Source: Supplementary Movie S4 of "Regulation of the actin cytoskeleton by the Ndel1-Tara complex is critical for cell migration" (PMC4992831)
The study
The authors use cultured human SH-SY5Y neuroblastoma cells to test what two proteins, Ndel1 (studied mostly for its microtubule functions) and Tara (TRIOBP-1, an F-actin-binding protein), do in cell movement and in the actin cytoskeleton. They raise or lower the level of each protein and film the cell edge.

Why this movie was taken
It is one of a set of nine comparing conditions; here the cells overexpress both wild-type Tara and Ndel1. Other movies show control cells, each protein alone, a Tara deletion mutant with Ndel1, knockdowns and rescues. The single greyscale channel is RFP-UtrCH, the actin-binding domain of utrophin, which labels F-actin (brighter means more probe signal). Tara and Ndel1 themselves are not shown. Live spinning disc confocal imaging, one frame every 10 s for 20 min (121 frames). No scale bar or clock is printed. The paper defines filopodia as thin (<1 µm wide) UtrCH-positive protrusions reaching at least 0.75 µm from the leading edge.

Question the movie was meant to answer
How do F-actin and filopodia at the cell edge behave over time when both proteins are overexpressed?

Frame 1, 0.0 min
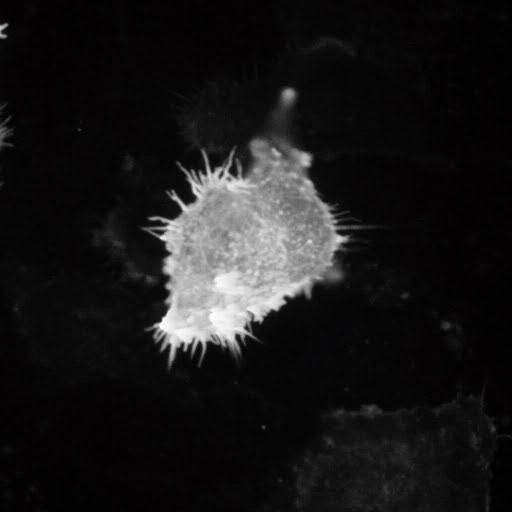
An SH-SY5Y cell shapes its margin by balancing two F-actin systems. Branched, Arp2/3-nucleated networks push out lamellipodia and ruffles, while parallel bundles, elongated at their tips by formins or Ena/VASP and crosslinked by fascin, form filopodia. Retrograde flow and disassembly pull both back, so a filopodium lengthens only while tip assembly outpaces them. Tara binds F-actin and is known from other work to stabilise it. Ndel1 is best known as a partner of Lis1 and dynein on microtubules, and the experiment asks whether, raised together with Tara, it also alters actin at the edge.

This cell already carries a heavily protrusive cortex. UtrCH-positive spikes, many of them long and some bent or apparently forked at the base, stand in clusters on several sides rather than at one front. F-actin is densest along one margin, where thick, overlapping folds that look like ruffles bear a fringe of filopodia; another dense fold lies inward from it. The opposite end narrows to a blurred, bulb-tipped process, perhaps a tail lifted out of focus, so the cell may be polarised toward the ruffled side. Finer fibres on one flank may be retraction fibres. Neighbours are much dimmer, probably because they express less probe, so their brightness says little about their actin. One frame cannot show turnover, or attribute this state to the two proteins.

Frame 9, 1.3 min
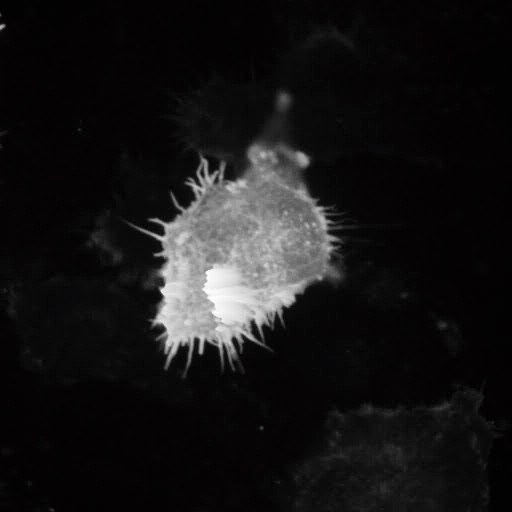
The cell is rebuilding its cortical F-actin faster than it changes shape. Along the ruffled side, UtrCH signal drops at the corner while the inward fold enlarges step by step and joins the fold nearer the margin into one dense mass. Arp2/3-driven dorsal ruffling, actomyosin folding or rearward flow could each do this; the mass looks close to saturated, so its brightness cannot be read as F-actin amount. That margin has barely advanced, which weakens my suggestion that it is a migrating front.

Filopodia turn over locally. One on the left flank lengthens clearly within about a minute, so tip assembly there probably outpaces retrograde flow. More separate spikes now stand out from the ragged lower-right margin, while the upper-left cluster thins as some shorten or draw together. On the opposite flank, the edge pulls in slightly while thin fibres still reach outward, which supports some being retraction fibres. Without the control movies, none of this can be credited to Tara and Ndel1.

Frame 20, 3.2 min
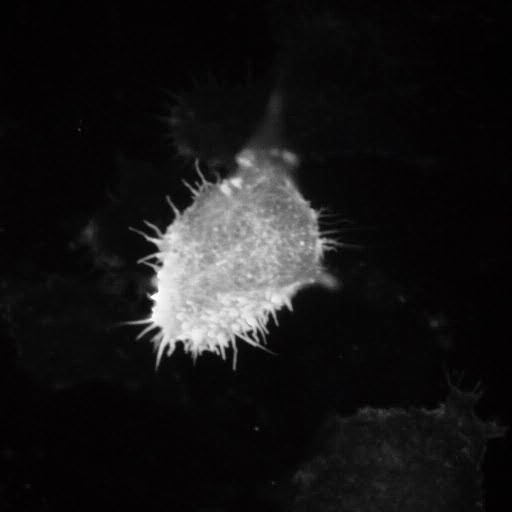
The cell dismantles its dense inner actin mass within little more than a minute. The mass breaks into wedges by about 2.0 min, and these shrink in place and are gone by about 2.8 min, so disassembly or unfolding explains this better than rearward flow. Its sharp edge and parallel one-sided streaks suggest detector saturation, so my earlier note probably overread its enlargement and fusion.

UtrCH signal rises abruptly at about 2.2-2.5 min along the lower-left margin, but the rest of the cell and a dim neighbour brighten by roughly a tenth at the same moment. Focus or illumination therefore explains much of it, and only the excess at the margin hints at local F-actin gain. Small knobs now cover the lower cortex, probably short ruffles or microvillus-like bundles seen end-on. The mass disappears while everything else brightens, so its loss is real.

Filopodia keep turning over separately: the upper-left cluster thins to a few bent spikes, the long left-flank spike shortens, and new ones extend beside it and sideways from the lower-left corner. The opposite flank pulls in slightly beyond the field's drift, leaving fibres outstretched, further support for retraction fibres. The upper process loses its bulb, by withdrawal or defocus.

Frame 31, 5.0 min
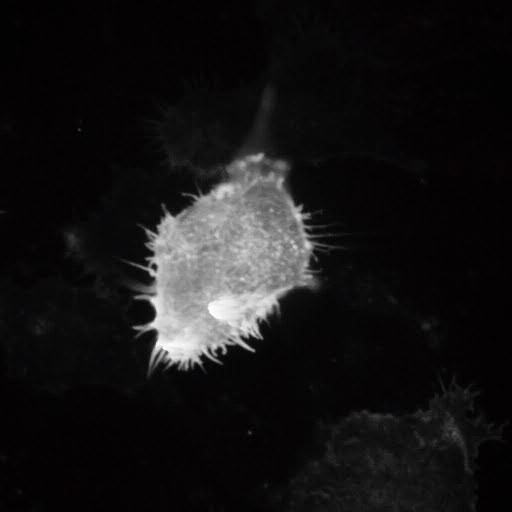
The cell rebuilds the kind of dense inner fold it dismantled earlier, so its dorsal cortex seems to cycle between scattered and gathered F-actin. Knobs on the lower cortex give way to patches within about 20 s, and these consolidate over the next minute into one compact mass. Ruffles probably fold together, through Arp2/3-driven assembly or myosin contraction. Saturation and one-sided streaks still obscure its true shape and F-actin content. The left flank dims meanwhile, while a second dense patch of similar extent forms at the lower-left corner, and the corner itself bulges outward, so protrusion is local here.

Filopodia now shorten or bend more often than they lengthen. The upper-left cluster shrinks to stubs, a left-flank pair curls into a loop that then opens, and lower spikes become shorter and hooked. One straight left-flank spike remains extended.

After allowing for drift, the opposite flank keeps pulling in slightly, most at its lower corner, while its fibres stay outstretched, consistent with anchorage. A dim neighbour's corner also fans out more spikes, so such activity isn't unique to this bright cell.

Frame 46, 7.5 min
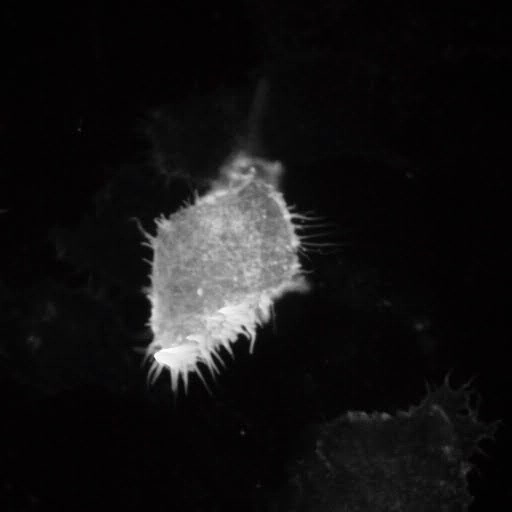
The cell dismantles its inner fold a second time but keeps F-actin concentrated at the lower-left corner, which supports the dorsal cortex alternating between gathered and scattered states. The compact mass shrinks to a small wedge on the marginal ruffles within about a minute, then gives way to a ragged dense band along the margin. Meanwhile the corner patch persists at about the same extent, with a denser core, so the corner gains too little to suggest that it simply receives the fold's actin; separate local assembly and folding would look the same.

Filopodial balance shifts by region. At the corner, spikes lengthen and splay outward as the edge bulges modestly forward, so tip assembly probably outpaces retrograde flow there. Along the left flank, the straight spike I called extended shortens and disappears, leaving mostly stubs, and the edge there pulls in too, though one upper-left filopodium lengthens and bends.

After allowing for drift, the opposite flank retreats while its fibre tips stay out, so the exposed fibres lengthen: the best evidence yet for retraction fibres. The cell therefore narrows from both flanks while its corner advances, a slow creep of the body toward the corner and ruffled side rather than remodelling in place.

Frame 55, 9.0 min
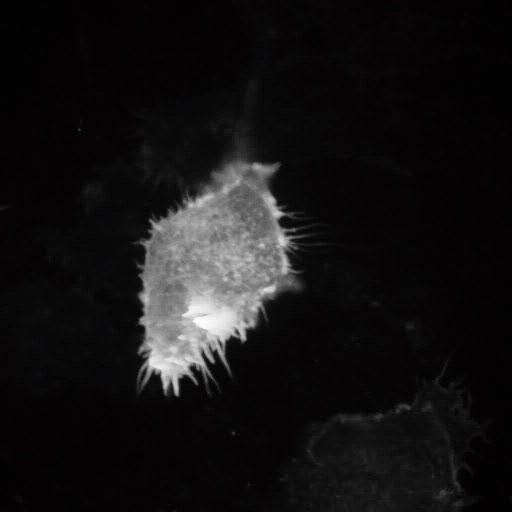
The cell gathers its lower dorsal cortex into a dense fold for a third time, so this looks like a recurring behaviour with a cycle of a few minutes. The ragged marginal band starts to thicken within about half a minute, and its UtrCH-dense part then grows inward. This suggests that ruffles fold back onto the cell as Arp2/3-driven assembly continues, perhaps with myosin contraction, though saturation still hides its true content.

The corner mass breaks up as the fold forms, but it partly re-forms while the fold keeps growing, then fades to a thin band. That overlap further weakens the idea that one simply supplies the other; separately timed ruffles fit better.

Filopodia persist along the corner, and some beside the fold remain long, but the longest spike on the lower margin hooks and shortens, and the bent upper-left one retracts to a stub. After allowing for drift, the opposite flank barely moves, its fibre tips still outstretched, while the upper end pulls in and the lower-left corner edges further out. The body has by now crept nearly a tenth of its length toward its corner and ruffled side, partly through this change of shape.

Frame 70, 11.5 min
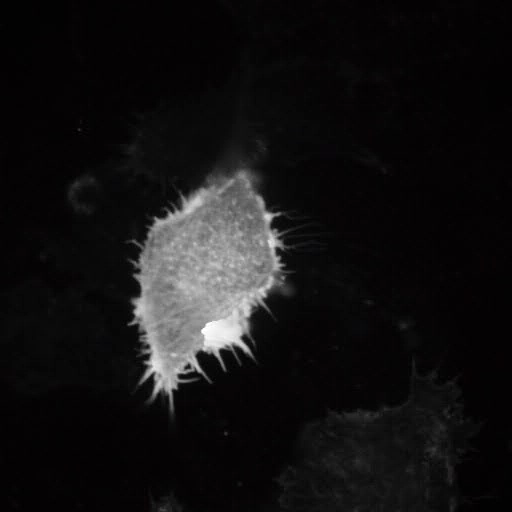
The cell shrinks its third dorsal fold without fully dismantling it, which weakens the regular cycle I proposed. The inner part of the fold breaks up within about a minute. A compact remnant then stays on the ruffled margin and enlarges again slightly. Local disassembly or unfolding inward, with assembly continuing at the edge, would explain this, though saturation still hides the F-actin content. Faint fibres toward the corner become visible as the overlying ruffles thin; they are probably cortical bundles.

The corner's dense band fades as the corner tapers and extends a long central filopodium, so spike growth there doesn't need the dense mass. Along the lower margin the crowded fringe becomes fewer, straighter, well-separated spikes, and a straight one lengthens beside the opposite flank. Left-flank stubs lengthen again into short, bent spikes, reversing their earlier loss. Around the whole outline, countable spikes are near their lowest so far.

The flap at the upper end shrinks away, by withdrawal or defocus. After allowing for drift, the opposite flank holds position with its fibres outstretched and the left flank pulls in slightly. The corner has stopped advancing and the ruffled margin moves out only a little, so protrusion is briefly weak everywhere, although the body still creeps toward that side as its upper end withdraws.

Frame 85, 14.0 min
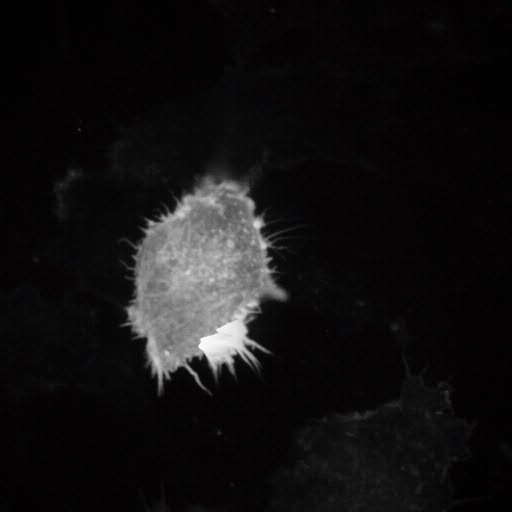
The cell keeps its marginal fold instead of dismantling it, further weakening the regular cycle I proposed. The fold broadens along the ruffled margin from about 12.3 min and pushes outward by about a twentieth of the body's length, while thick-based filopodia splay from it. Continued branched assembly probably supplies filaments that are bundled into spikes, though saturation blurs where the fold ends and the spikes begin.

The lower-left corner, which led the cell's advance until about 9 min, does the opposite. Its UtrCH signal briefly brightens, then fades as its spikes draw together and the tip withdraws well beyond drift, so a dense patch there doesn't ensure protrusion and the cell seems to be exchanging one protrusive site for another. Beside it, one filopodium lengthens past its neighbours by about 13.7 min, then kinks, perhaps as its tip resists retraction or buckles.

The upper point blunts into a ruffled edge, so the cell rounds up somewhat. The opposite flank pulls in slightly and its fibres look shorter or fainter, so their anchorage may be loosening. The blurred lobe at its lower corner, present since the start, becomes longer and clearer, by extension or by coming nearer the focal plane.

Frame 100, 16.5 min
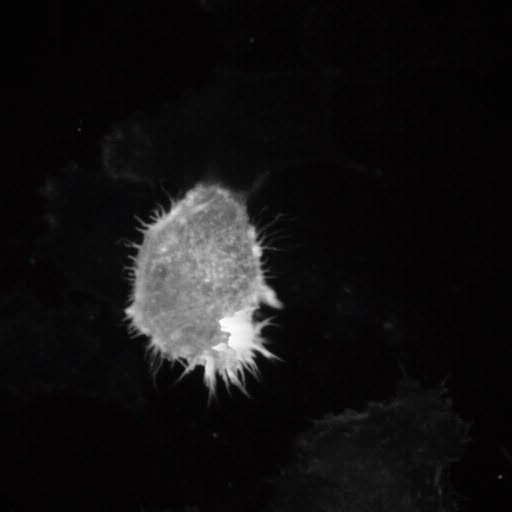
The cell advances its ruffled margin by about a tenth of its body length in 2.5 min, while the lower-left corner gives way, so the protrusive front is moving round the edge. The marginal F-actin fold moves with it: the part nearer the corner thins from about 14.8 min, and the dense part settles beside the opposite flank's lower corner. Assembly probably continues on one side while the other disassembles or unfolds, although saturation obscures the fold's true borders. Filopodia now fan around this region, and new ones project sideways from about 15.7 min, so bundling at the edge persists as the front shifts.

The kinked filopodium shortens and is gone by about 16 min, favouring retraction or collapse. The lower-left corner withdraws and rounds off, leaving a faint fibre outside, probably a retraction fibre. Left-flank spikes become longer and straighter, especially near the upper end, where ruffles give way to a smoother edge backed by oblique cortical bundles.

The opposite flank retreats slightly beyond drift. Its fibres now look fainter, more curved and rearranged, which suggests weaker anchorage or some filopodia among them. Its lower-corner lobe sharpens, by extension or refocusing.

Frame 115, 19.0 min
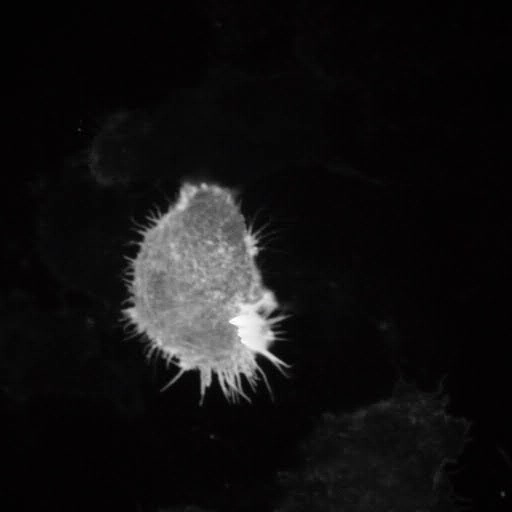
The cell keeps its marginal F-actin fold for at least another 2.5 min but shifts it outward: the inward fragment is gone by 17.0 min, the inner border recedes and the edge beside it bulges by a further twentieth of the body's length. Disassembly or unfolding inward, with continued assembly at the margin, probably explains this, though saturation hides the F-actin content. Sideways filopodia from this bulge become straighter and better separated by 19 min, and a thick spike below them persists, perhaps as merged bundles. Near the former lower-left corner, one straight filopodium lengthens, so growth still doesn't require a dense fold nearby.

The opposite flank's lower lobe shortens and blunts after about 17.7 min, and UtrCH-positive ruffles fill the cleft between it and the fold. This reverses its earlier apparent extension. Above it, the flank becomes slightly concave and its fibres fewer, while F-actin gathers at their bases, consistent with cortical tension pulling between remaining attachments.

The upper shoulder builds a knobbly ruffle from about 17 min as the oblique bundles fade, so its smooth edge was transient. Left-flank filopodia become more numerous. With the flanks nearly stationary and the front bulging, the cell is now moving mainly by protrusion on its ruffled side.

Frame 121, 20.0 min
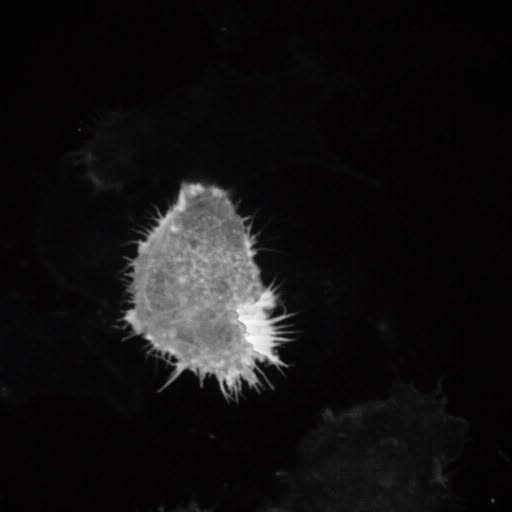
The cell turns its dense marginal fold into a base for filopodia. From about 19.5 min the sideways spikes beside the opposite flank become straighter, longer and more numerous, while the fold's inner point recedes and the margin keeps advancing. Existing filaments are probably being bundled and extended at their tips as the inner side disassembles or unfolds, although saturation hides the F-actin content. The thick spike below shortens and frays into finer points, supporting my guess of merged bundles.

Elsewhere the balance differs: several spikes on the lower margin shorten, including its longest, while the straight filopodium near the former lower-left corner persists. The opposite flank's lower lobe sprouts short spikes. Above it, F-actin at the fibre bases thins and fewer long fibres remain, so the gathering I linked to tension was short-lived.

Over 20 min, the cell has moved as well as remodelled. After allowing for drift, its body has shifted by nearly a fifth of its length toward the ruffled side, as the upper end and both flanks withdrew and that margin advanced by almost a third of the body's length, mostly after 12 min. Spikes are now about as numerous as at any time in the movie. Whether Tara and Ndel1 cause any of this needs many cells per condition.

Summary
The cell continually balances actin assembly, bundling, retrograde flow and disassembly at its edge; branched networks probably form its ruffles, and tip-elongated parallel bundles its filopodia. At 0 min, UtrCH-positive spikes stand on several sides and ruffles crowd one margin. Dense dorsal F-actin disperses by about 2.8 min, gathers into a compact fold by 5.0 min, disperses by 7.5 min and gathers again by 9.0 min. From 11.5 min a remnant persists on the margin instead, slides toward the opposite flank (16.5 min) and carries long, splayed filopodia at 20.0 min. The cell also changes its protrusive site: the lower-left corner bulges out until about 9 min and withdraws after about 12 min, while the ruffled margin, almost still until then, advances steadily by about a quarter of the body's length. The upper end and both flanks pull in, one leaving probable retraction fibres. After allowing for drift, the body shifts by nearly a fifth of its length toward its ruffled side, through protrusion, withdrawal and change of shape together.

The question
Partly answered. With both proteins overexpressed, this cell keeps many filopodia throughout, but they are dynamic rather than fixed: spikes counted around the outline fall from about 30 at the start to just over 20 near 10 min, then rise to about 35 by the end. Left-flank spikes become stubs by 9.0 min, lengthen by 16.5 min and are most numerous from about 17.5 min; new sideways spikes lengthen by 20.0 min. F-actin at the edge is just as changeable, forming dense folds that disperse, reform and relocate (5.0, 9.0, 16.5 and 20.0 min). Counted the same way, the filmed control, Tara-only, Ndel1-only and Tara-mutant-plus-Ndel1 cells all carry fewer spikes per length of edge on average (the control about a fifth fewer), although the counts overlap in time and those cells also show shifting bright patches. That agrees in direction with reports that Tara and Ndel1 work together to raise F-actin and speed migration in neuroblastoma cells (PMC7663296), but one cell per condition, with differing probe brightness, cannot establish an effect on number, length or lifetime.

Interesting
Dorsal F-actin gathers repeatedly, then settles at the margin. This could reflect excitable Rac–Arp2/3 assembly, as recurrent dorsal ruffle waves elsewhere behave (PMC5902610), or actomyosin folding. I am confident of the recurrence, but not of a regular period or mechanism, since saturation hides content and the whole field brightens at about 2.3 min. Unsaturated z-stacks with CK-666 or blebbistatin would separate these.

Sustained advance begins only once the dense fold stays on the margin (from about 12 min), as the former leading corner collapses. The two sites may compete for actin or for Rac signalling, which is a guess from timing in one cell. Filopodia lengthen both beside the fold (20.0 min) and away from it (near the former corner, 19.0 min), so local tip assembly may matter more than nearby F-actin density. A Rac sensor with tagged VASP or formin and actin speckles would test both.

The flank opposite the left-flank filopodia retreats while its thin fibres stay outstretched (7.5 min), then loses many of them (20.0 min). Detaching adhesions could allow narrowing and the shift toward the ruffled side. I am sure of the retreat, less sure that all the fibres are retraction fibres. Imaging paxillin or integrin with a membrane marker and traction force would test both.

